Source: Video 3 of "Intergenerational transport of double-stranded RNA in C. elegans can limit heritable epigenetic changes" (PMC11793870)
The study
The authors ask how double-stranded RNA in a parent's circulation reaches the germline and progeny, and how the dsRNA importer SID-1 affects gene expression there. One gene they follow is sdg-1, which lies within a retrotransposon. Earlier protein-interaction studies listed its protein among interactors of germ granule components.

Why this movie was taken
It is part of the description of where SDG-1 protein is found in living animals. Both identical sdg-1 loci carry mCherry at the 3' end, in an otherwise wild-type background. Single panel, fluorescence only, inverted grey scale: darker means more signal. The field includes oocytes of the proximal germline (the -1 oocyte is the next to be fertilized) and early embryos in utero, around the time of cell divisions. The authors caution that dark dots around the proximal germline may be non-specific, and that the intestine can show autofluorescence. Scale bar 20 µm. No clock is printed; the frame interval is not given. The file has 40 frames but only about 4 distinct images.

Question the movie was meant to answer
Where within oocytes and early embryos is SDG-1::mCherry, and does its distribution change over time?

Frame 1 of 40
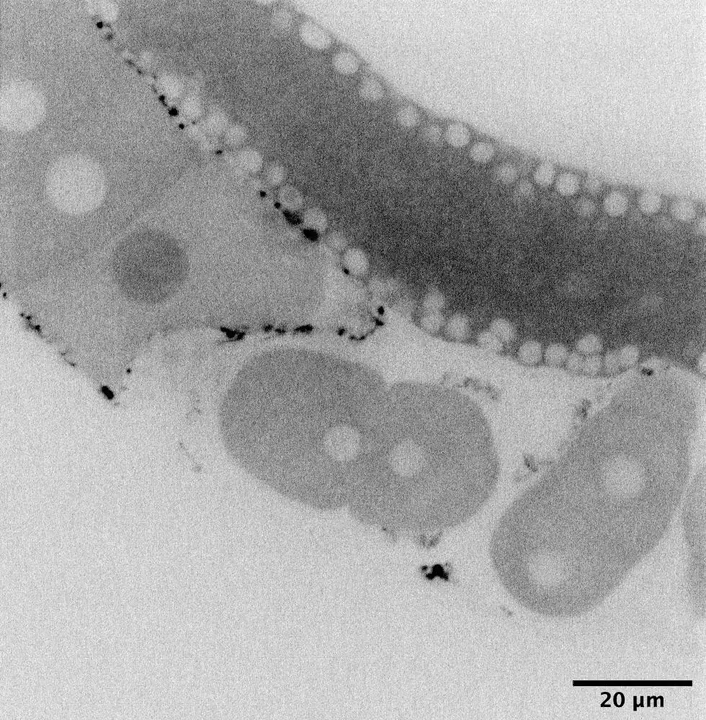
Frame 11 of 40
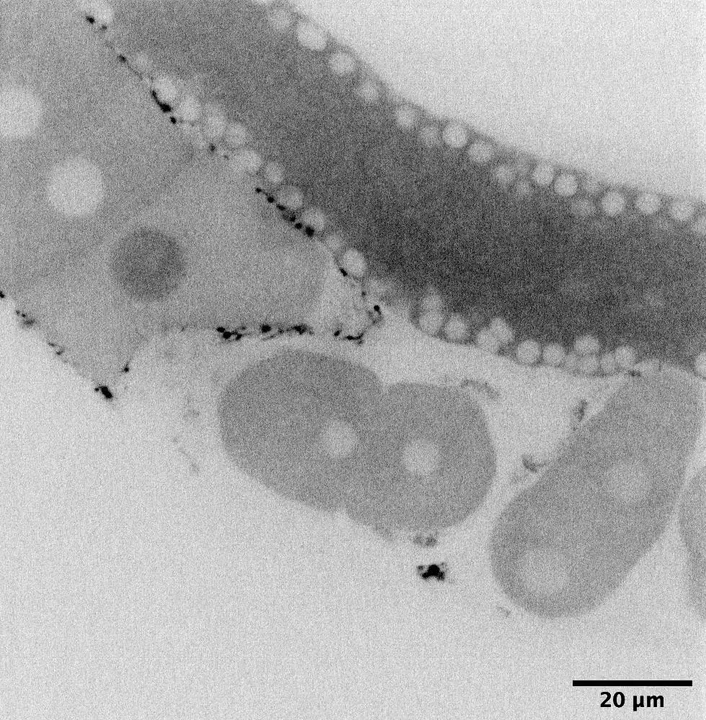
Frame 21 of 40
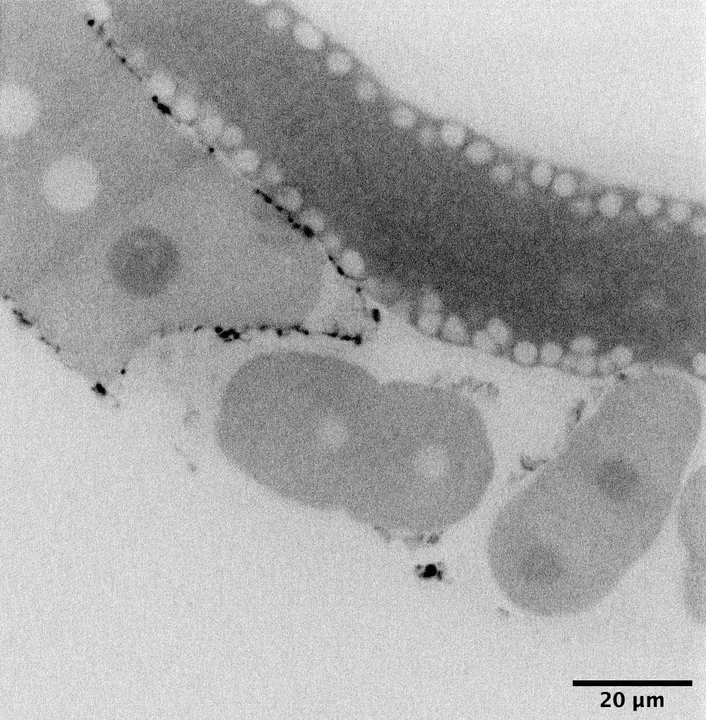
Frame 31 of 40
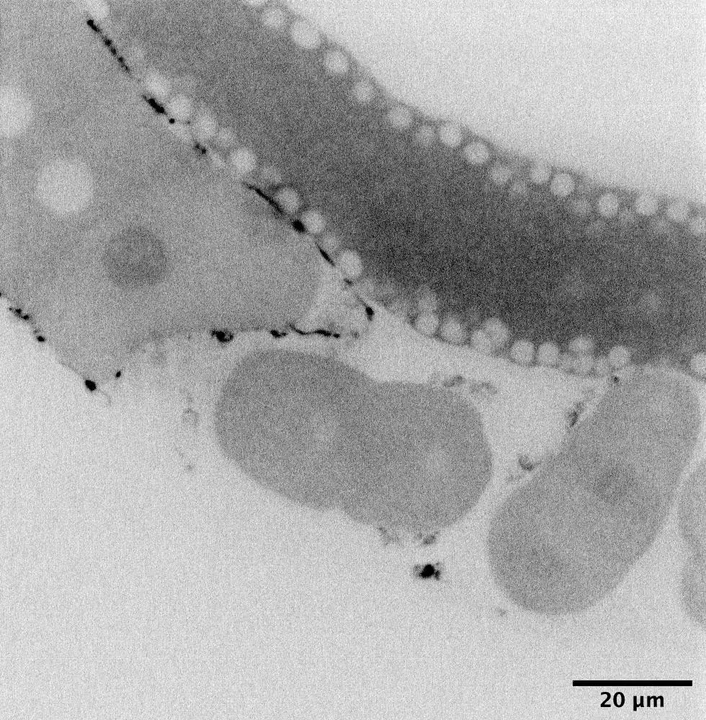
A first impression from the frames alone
Transient SDG-1 accumulation in a compact nuclear region, probably through mitosis. Seen: two SDG-1-poor nuclei pale (frame 11), become richer than the cytoplasm (frame 21), then lose contrast (frame 31). The SDG-1-rich regions stay compact, about 7 µm, rather than spreading. Established: simple mixing after envelope permeabilisation would equalise levels, but an inert tetrameric GFP can exceed cytoplasmic level in the nuclear volume of C. elegans oocytes at breakdown (PMC11222656). Inference: organelle exclusion around a forming spindle, chromatin or spindle binding, or cell-cycle-gated import could each explain it.

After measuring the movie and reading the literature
SDG-1 fills the nuclear space around division
A protein normally kept out of embryonic nuclei enters the nuclear space, apparently as cells divide, and for a time is more concentrated there than outside, which the source paper already reports.

What cannot be tested comes first. There is no envelope, histone or tubulin marker, no inert mCherry in embryos, and no frame interval for this movie. The cause of what is seen stays open.

What is seen is solid. In the embryo farther from the oocytes, 2 of 2 nuclei change from excluding SDG-1::mCherry to holding more than the cytoplasm: 0.54, 0.71, 1.47, 1.29 and 0.49, 0.66, 1.37, 1.21 over four stills, against 0.90-1.05 for shams. The -2 oocyte nucleus stays near 0.45, so global brightness or focus is not the reason. The excess covers about the former nuclear area, 7-8 um across. It declines in 2 of 2, but neither returns to exclusion before the movie ends.

Across Videos 2, 3 and 4, five nuclear regions make this reversal. One, the second embryo in Video 2, completes the cycle back to 0.59. One, the Video 2 zygote, is followed by a furrow. In Video 4 the sister nucleus stays at 0.51-0.57 throughout. These movies show similar fields and may follow one animal. If so, the second embryo in Video 2 could be the one studied here at an earlier division, and 'two-cell' would be wrong.

One movie speaks against 'transient'. In Video 1 an embryo nucleus rises from 1.05 to about 1.24 and then stays at 1.22-1.27 for the last 12 of 15 stills, round and sharply bounded. A short interval, mitotic arrest or nuclear accumulation outside mitosis could explain it. I therefore lower mitotic timing for Video 3 to about 0.85 and raise gated import to about 0.12. I also withdraw an equalise-then-overshoot sequence, since it depended on disc placement.

The mechanism is inference. Inert tetrameric GFP concentrates in the oocyte nuclear volume at breakdown and dextran in the embryo spindle region. Yet GFP, mNeonGreen and MEX-5 show no excess in zygotes, while LIN-5, LIS-1 and NUD-2 do. So an excess is not automatic for soluble proteins, but size and oligomeric state are unmatched. Non-specific partitioning and selective retention both survive.

The source paper states the finding, cites Videos 3 and 4 for it, and ties it to envelope breakdown; Fig. 7D shows it in zygotes. Its ORF-deleted mCherry in Fig. 7E is shown in the germline only, so it does not test mitotic excess. What remains is quantification and one exception. This is already in print and of low interest.

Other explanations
1. Selective retention in the bulk spindle region by SDG-1 or a partner, about 0.27. For: monomeric GFP, mNeonGreen, MEX-5 lack an excess while LIN-5, LIS-1, NUD-2 have one. Against: dextran also accumulates; none is matched to SDG-1::mCherry in size or oligomeric state.
2. Gated import into intact nuclei, about 0.12, raised from 0.04. For: the long-lasting round dark nucleus in Video 1. Against: furrow after the Video 2 event; authors tie entry to breakdown.
3. Chromatin binding, about 0.05. Against: nuclear-sized filling with no plate. A paler streak at Video 2 frame 91 is too faint to use.
4. Spindle microtubule binding, about 0.05. For: possible elongation. Against: round at first, no poles seen.
5. Focus, bleaching, scaling: below 0.01; they cannot turn 2 of 2 pale nuclei dark while the -2 oocyte nucleus stays pale.

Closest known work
Nearest: PMC11793870 (source, opened, passages): same event, same movies, same timing claim. Left as new: only ratios, shams and the Video 1 exception.
PMC9273622 (opened, passages): zygote mitosis; dynein regulators, tubulin and dextran accumulate in the nuclear/spindle region after breakdown; GFP, mNeonGreen, MEX-5, ZYG-12 do not. Same phase, other proteins.
PMC11222656 (opened, passages): tetrameric GFP and tubulin concentrate in the oocyte nuclear volume at breakdown, nocodazole tubulin 1.2-fold; volume exclusion proposed. Meiosis, other probes. Cites Hayashi 2012 (about twofold tubulin in C. elegans mitotic embryos), which I did not read.
PMC12495482 (not opened, abstract only): ER excluded from the oocyte spindle.

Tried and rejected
Focus, bleaching, scaling rejected; chance texture rejected with fixed and recentred shams. Chromosome-shaped void: too weak. Equalise-then-overshoot: withdrawn. Reverse playback: not favoured, as cytoplasm and background fade in file order and Video 2 ends with furrowing. Video 2 second embryo at frames 51-71 recentred to 1.14-1.18, which I do not count, as that search picks extremes and no sham was run in that embryo. Fixed-disc outliers (Video 2 second embryo frames 111-121; Video 4 sister frame 181) vanished on recentring (0.59-0.66 and 0.51). Video 1 oocyte ratios in a check used wrongly placed discs and are discarded. Kinetics: not measurable. Searches 18-20, 22, 27, 28, 31, 32 gave nothing closer.

